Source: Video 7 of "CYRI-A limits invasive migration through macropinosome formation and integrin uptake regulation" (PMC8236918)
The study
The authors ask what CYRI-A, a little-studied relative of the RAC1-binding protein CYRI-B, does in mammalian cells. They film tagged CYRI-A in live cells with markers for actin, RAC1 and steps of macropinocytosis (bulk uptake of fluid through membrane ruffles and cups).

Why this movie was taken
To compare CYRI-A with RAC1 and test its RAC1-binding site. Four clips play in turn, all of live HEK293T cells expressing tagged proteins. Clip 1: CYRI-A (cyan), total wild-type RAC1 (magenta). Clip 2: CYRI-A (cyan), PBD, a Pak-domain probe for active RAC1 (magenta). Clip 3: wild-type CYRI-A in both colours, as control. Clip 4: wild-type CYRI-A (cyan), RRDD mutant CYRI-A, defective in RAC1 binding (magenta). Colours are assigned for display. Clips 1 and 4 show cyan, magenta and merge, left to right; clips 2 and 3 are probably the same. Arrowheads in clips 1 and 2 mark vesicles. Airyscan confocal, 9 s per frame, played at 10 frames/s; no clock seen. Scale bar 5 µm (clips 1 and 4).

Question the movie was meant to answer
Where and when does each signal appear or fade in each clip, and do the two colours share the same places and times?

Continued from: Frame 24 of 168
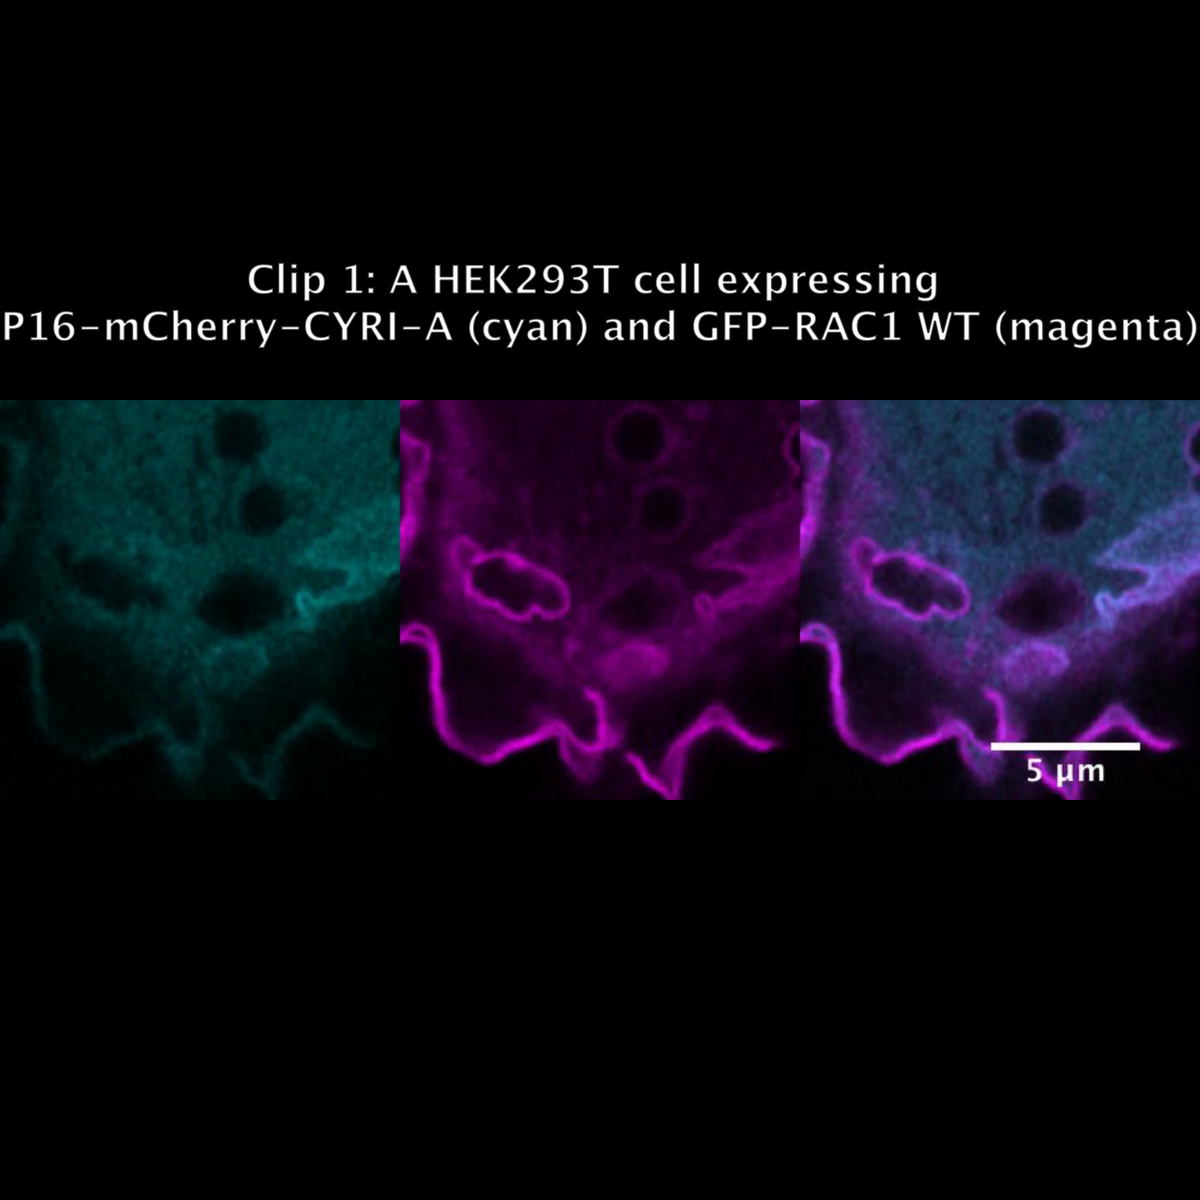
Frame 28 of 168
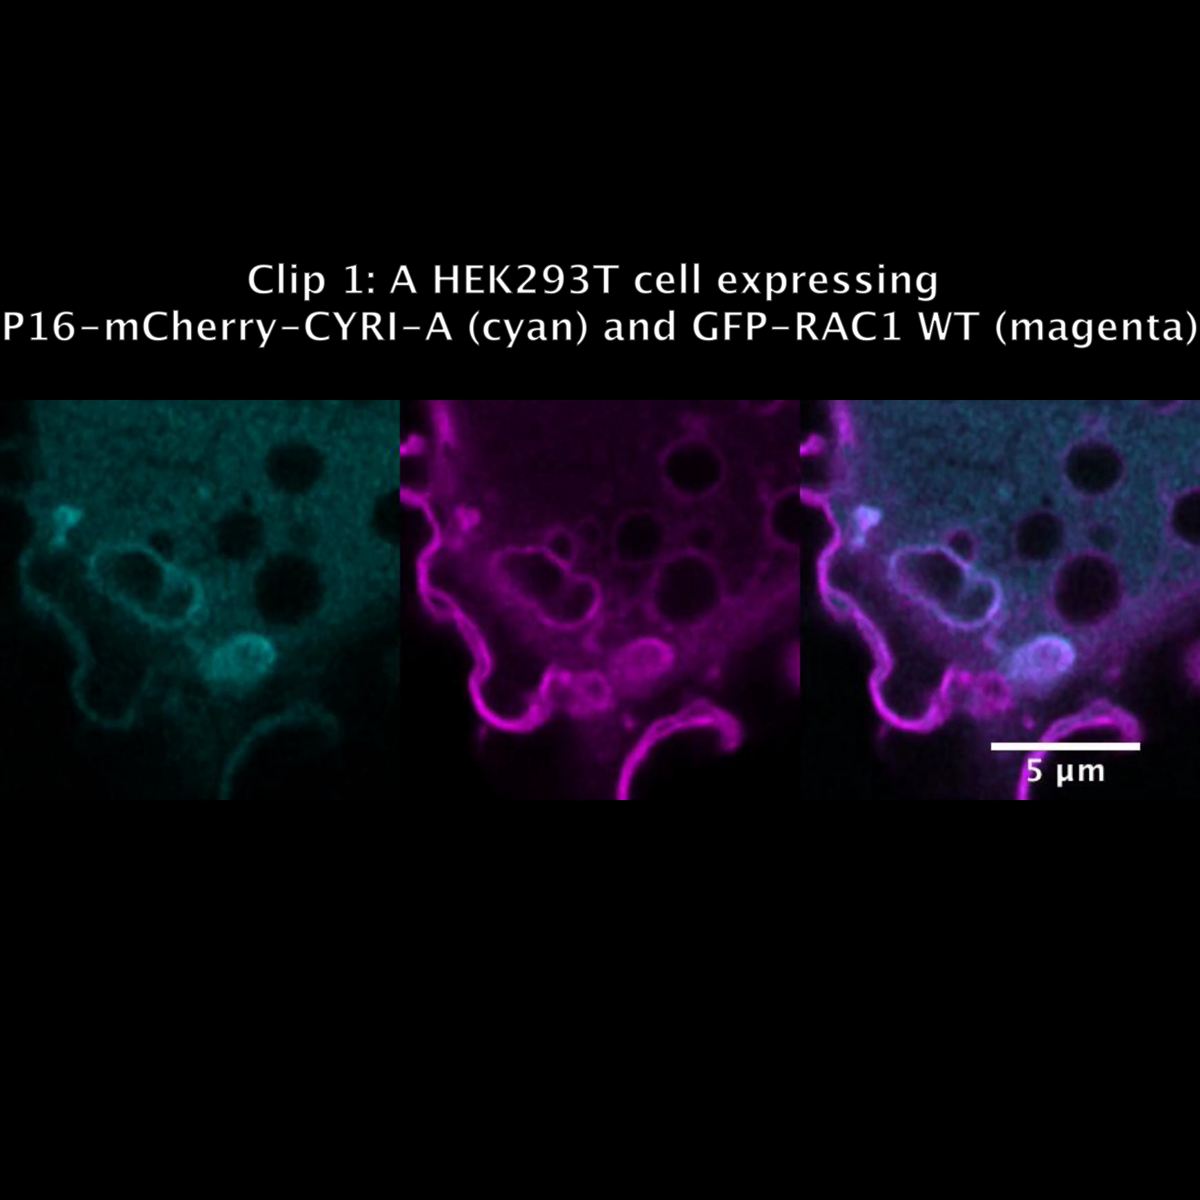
The large lobed macropinosome now runs through the same sequence, so late CYRI-A recruitment has followed RAC1 on three successive compartments. Its rim is RAC1-rich with CYRI-A near background at 207–216 s. CYRI-A is clear around the whole outline by 225 s and peaks at 234 s, when RAC1 has only begun to thin. By 243 s both are weaker, and here CYRI-A drops about as fast as RAC1, so the interval between the two exits is shorter than on the first macropinosome. The plasma membrane keeps strong RAC1 and only faint CYRI-A. This rim looks closed before CYRI-A loads, which favours a cue at or after sealing, although one section cannot prove closure. Its waist persists, crossed by CYRI-A-bearing membrane that is probably an infolding.

Two smaller RAC1-positive structures also gain CYRI-A: one from 216 s, still bright at 243 s, and one near the cell edge by 234 s. A RAC1-rich ring beside the ruffle has not. The fused vacuole rounds up without CYRI-A, consistent with relaxation after fusion. CYRI-A on the opposite fold disappears by 225 s, but the fold itself also leaves view.

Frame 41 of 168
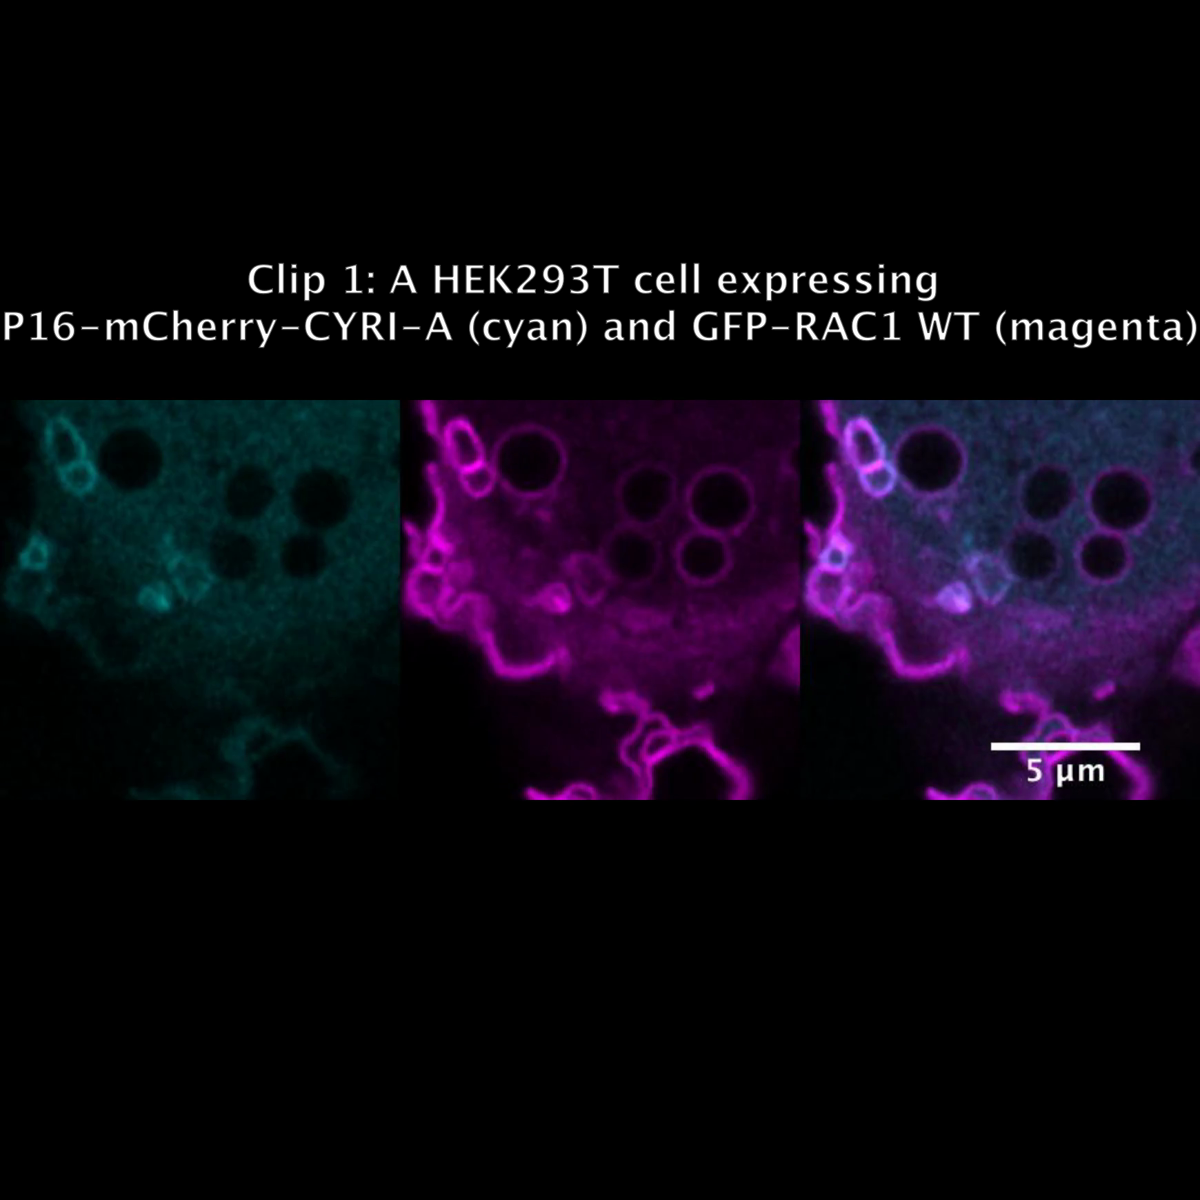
The cell completes one wave of maturation and starts another. The lobed macropinosome has lost its CYRI-A by 252 s and is round by 288 s, so its waist was transient. The smaller structure beside it follows: CYRI-A stays bright at 261 s as RAC1 thins, fades at 279 s, and a round vacuole lacking CYRI-A lies there at 306 s. At that moment CYRI-A is almost entirely cytosolic, showing that recruitment comes in episodes.

RAC1 loss is only partial: several vacuoles carry clear RAC1 rims without CYRI-A through 360 s, perhaps retained or regained. Some of this RAC1 may be inactive, but this probe cannot tell.

A large RAC1-lined pocket at the edge shrinks from view by 306 s, so it either collapsed or left focus. Meanwhile RAC1-rich rings form farther along the edge by 306–324 s and load CYRI-A at different times. One small ring stays near background at 333 s and doubles its CYRI-A signal by 342 s; a touching pair lags, still faint at 342 s, clear at 351 s and strong at 360 s. In each case RAC1 was there first. Two small inner vesicles now carry both proteins.

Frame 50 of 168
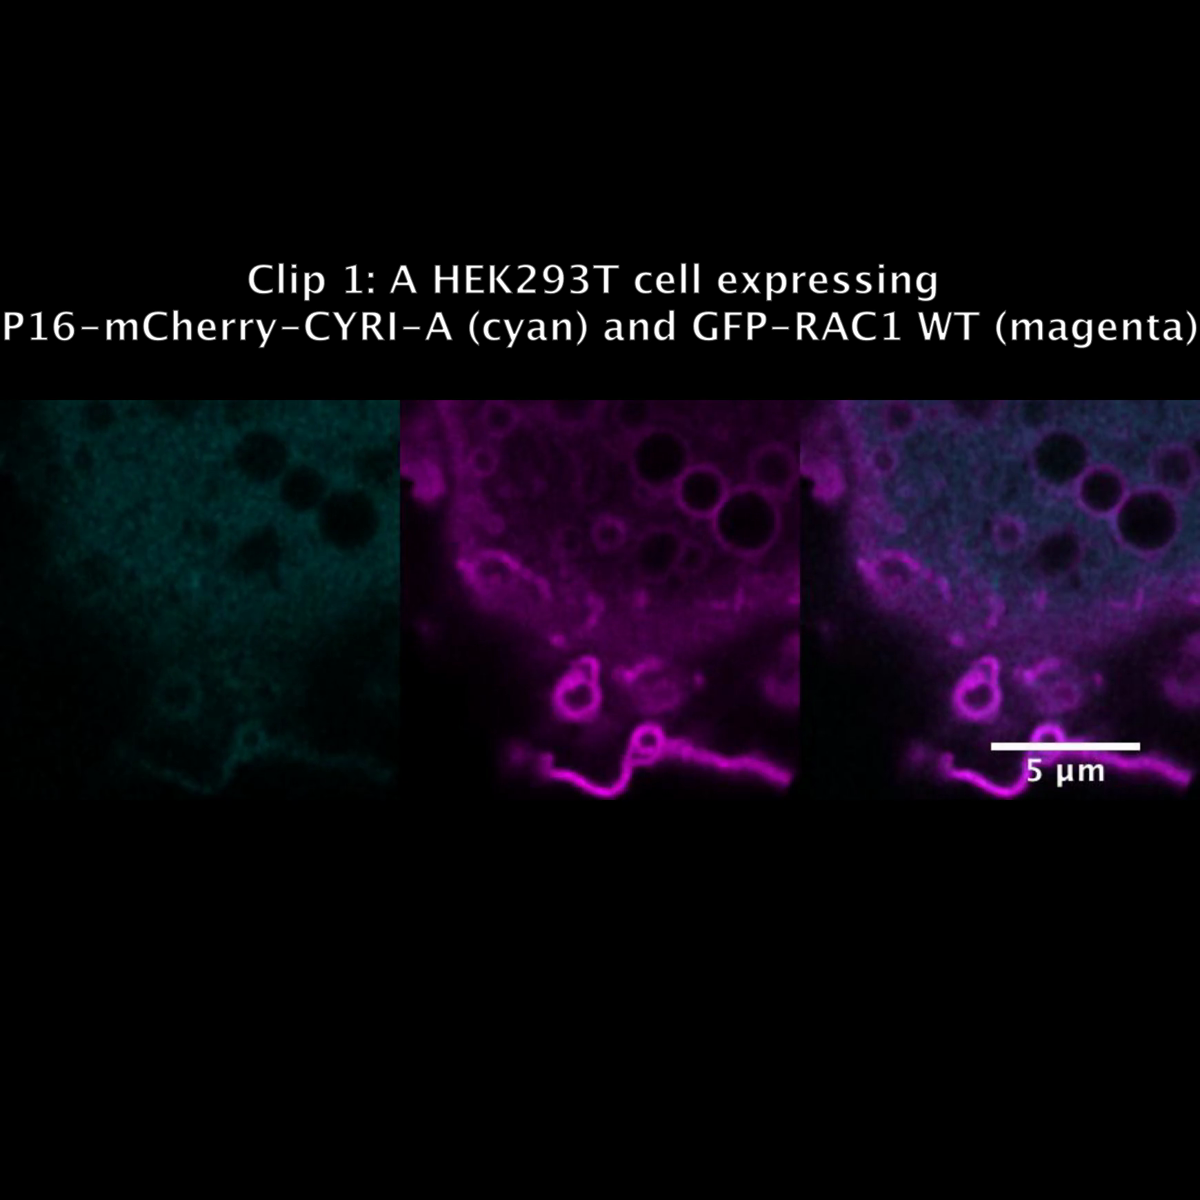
The two paired macropinosomes at the cell edge run through the same exit one after the other, so even touching compartments keep separate clocks. The larger one has lost most of its RAC1 by 387 s while CYRI-A still outlines it, and by 396 s it is rounder with little CYRI-A. The smaller one still carries both strongly at 387 s. Its RAC1 thins by 414 s with CYRI-A still bright, then CYRI-A is faint at 432 s and gone at 441 s, leaving a weak RAC1 rim. This again shows that RAC1 falls first but not completely.

Another edge compartment loses its CYRI-A between about 387 and 414 s, though membrane nearby is blurred. In the protrusion, CYRI-A gathers on folded inner membrane by 396 s, which then blurs and fades. A RAC1-rich fold beside it is hooked at 414 s and ring-shaped by 432 s, with only faint CYRI-A at 441 s. CYRI-A is otherwise mostly cytosolic, so this ring probably remains in the early RAC1-rich stage.

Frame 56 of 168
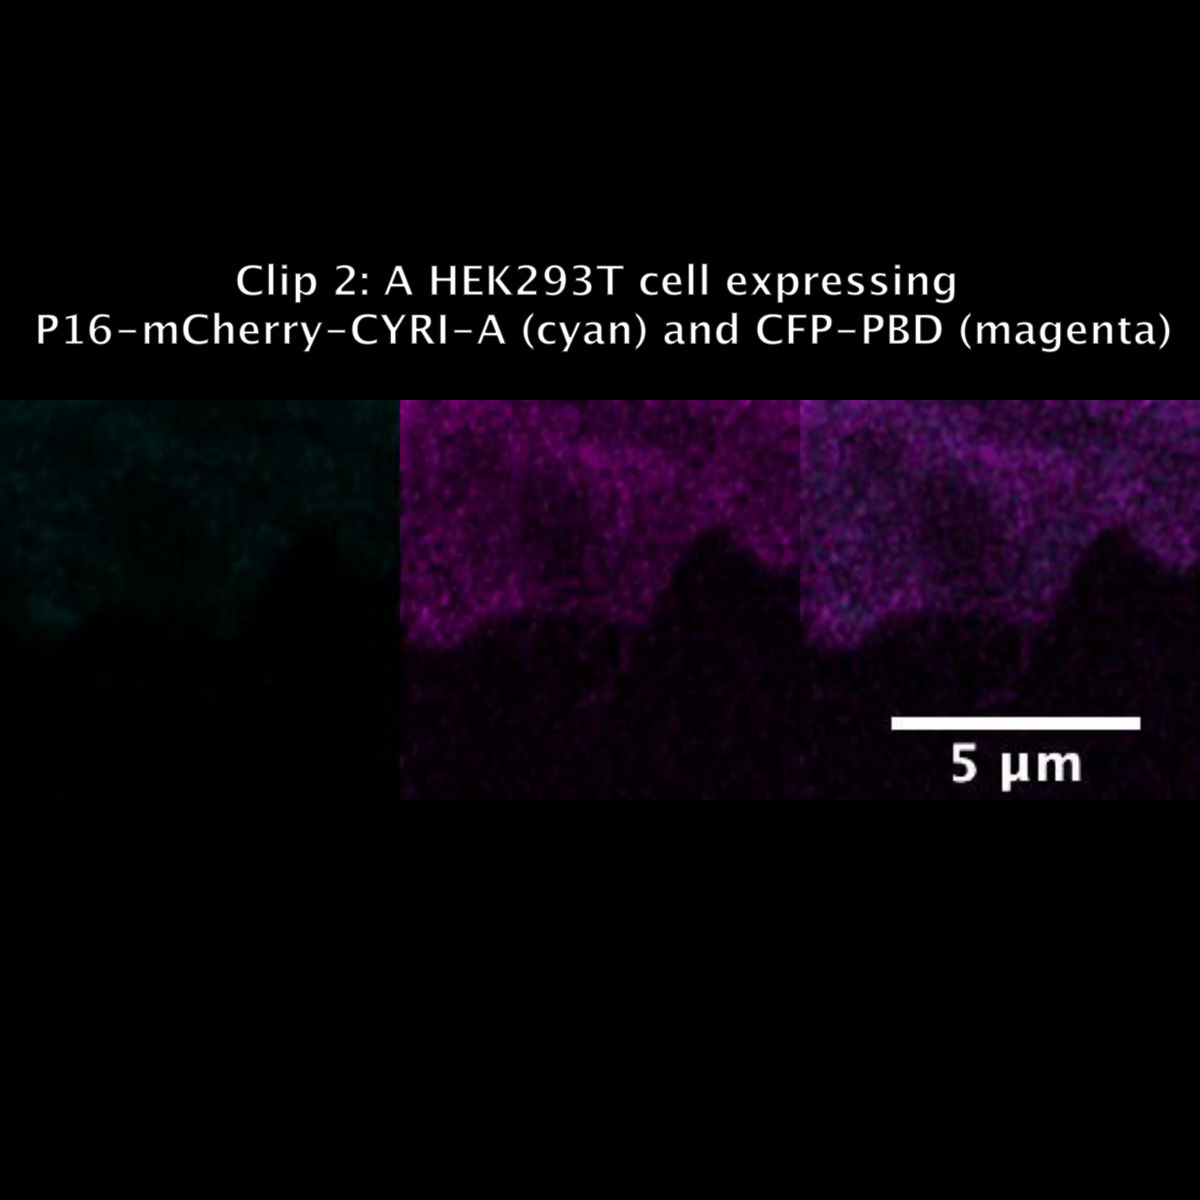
This is a different HEK293T cell, now asked where RAC1 is active rather than where it sits. The Pak-domain probe PBD binds GTP-loaded RAC1 (and also Cdc42), so PBD enrichment on a membrane reports signalling that total RAC1 in clip 1 could not.

At this first view the cell has little concentrated RAC1 activity. PBD is mostly diffuse in the cytoplasm, as expected for unbound soluble probe, and so is the much fainter CYRI-A; neither outlines a clear vesicle. Just outside the cell body, thin, weak PBD-bearing strands partly frame a dark space about 1 µm wide. This is probably a fine ruffle or an early cup, with no CYRI-A detectable on it, but the signal is close to the noise. A dim oval patch in the cytoplasm excludes both proteins, perhaps an organelle or an older vacuole out of focus. The order of active RAC1 and CYRI-A cannot yet be judged.

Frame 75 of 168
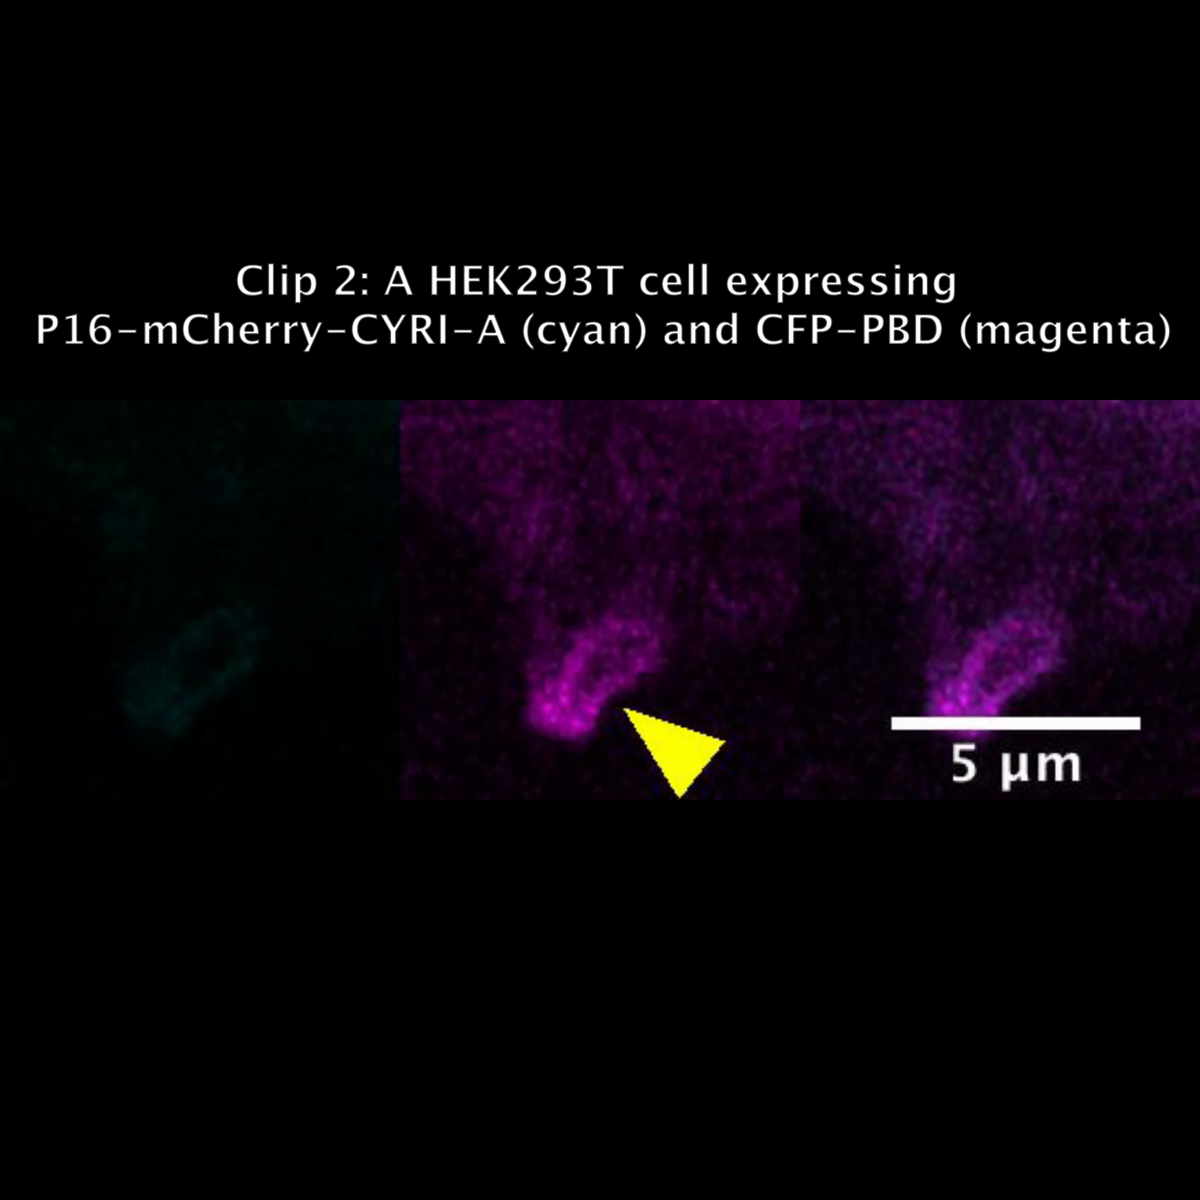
RAC1 signalling now switches on locally as the cell builds an uptake pocket, and CYRI-A shares that membrane at a low level while RAC1 is active. Within 9–18 s of the previous view, PBD concentrates along one flank and the tip of a protrusion, with CYRI-A faintly on the same edge. By 54 s the tip has split into folds carrying both signals, and at 81 s weaker strands flank a gap. This rise and dip fits brief bursts of RAC1 activity, though ruffles moving through focus could contribute.

The pocket is framed by folds at its tip from 99 s, angular and PBD-rich by 117 s, hooked around a lumen at 144 s, and an elongated, apparently closed ring at 171 s. CYRI-A follows the same folds from 99 s and outlines most of the final rim, while PBD is strongest at the outer end. CYRI-A looks dim because this cell expresses little of it; relative to its own cytosol it is enriched about fourfold by 126 s, as PBD is. Active RAC1 and low-level CYRI-A therefore share the forming pocket without a clear delay, consistent with binding to active RAC1, although thin folds crowding together could raise both. PBD has not yet shown the decline that would indicate shutdown.

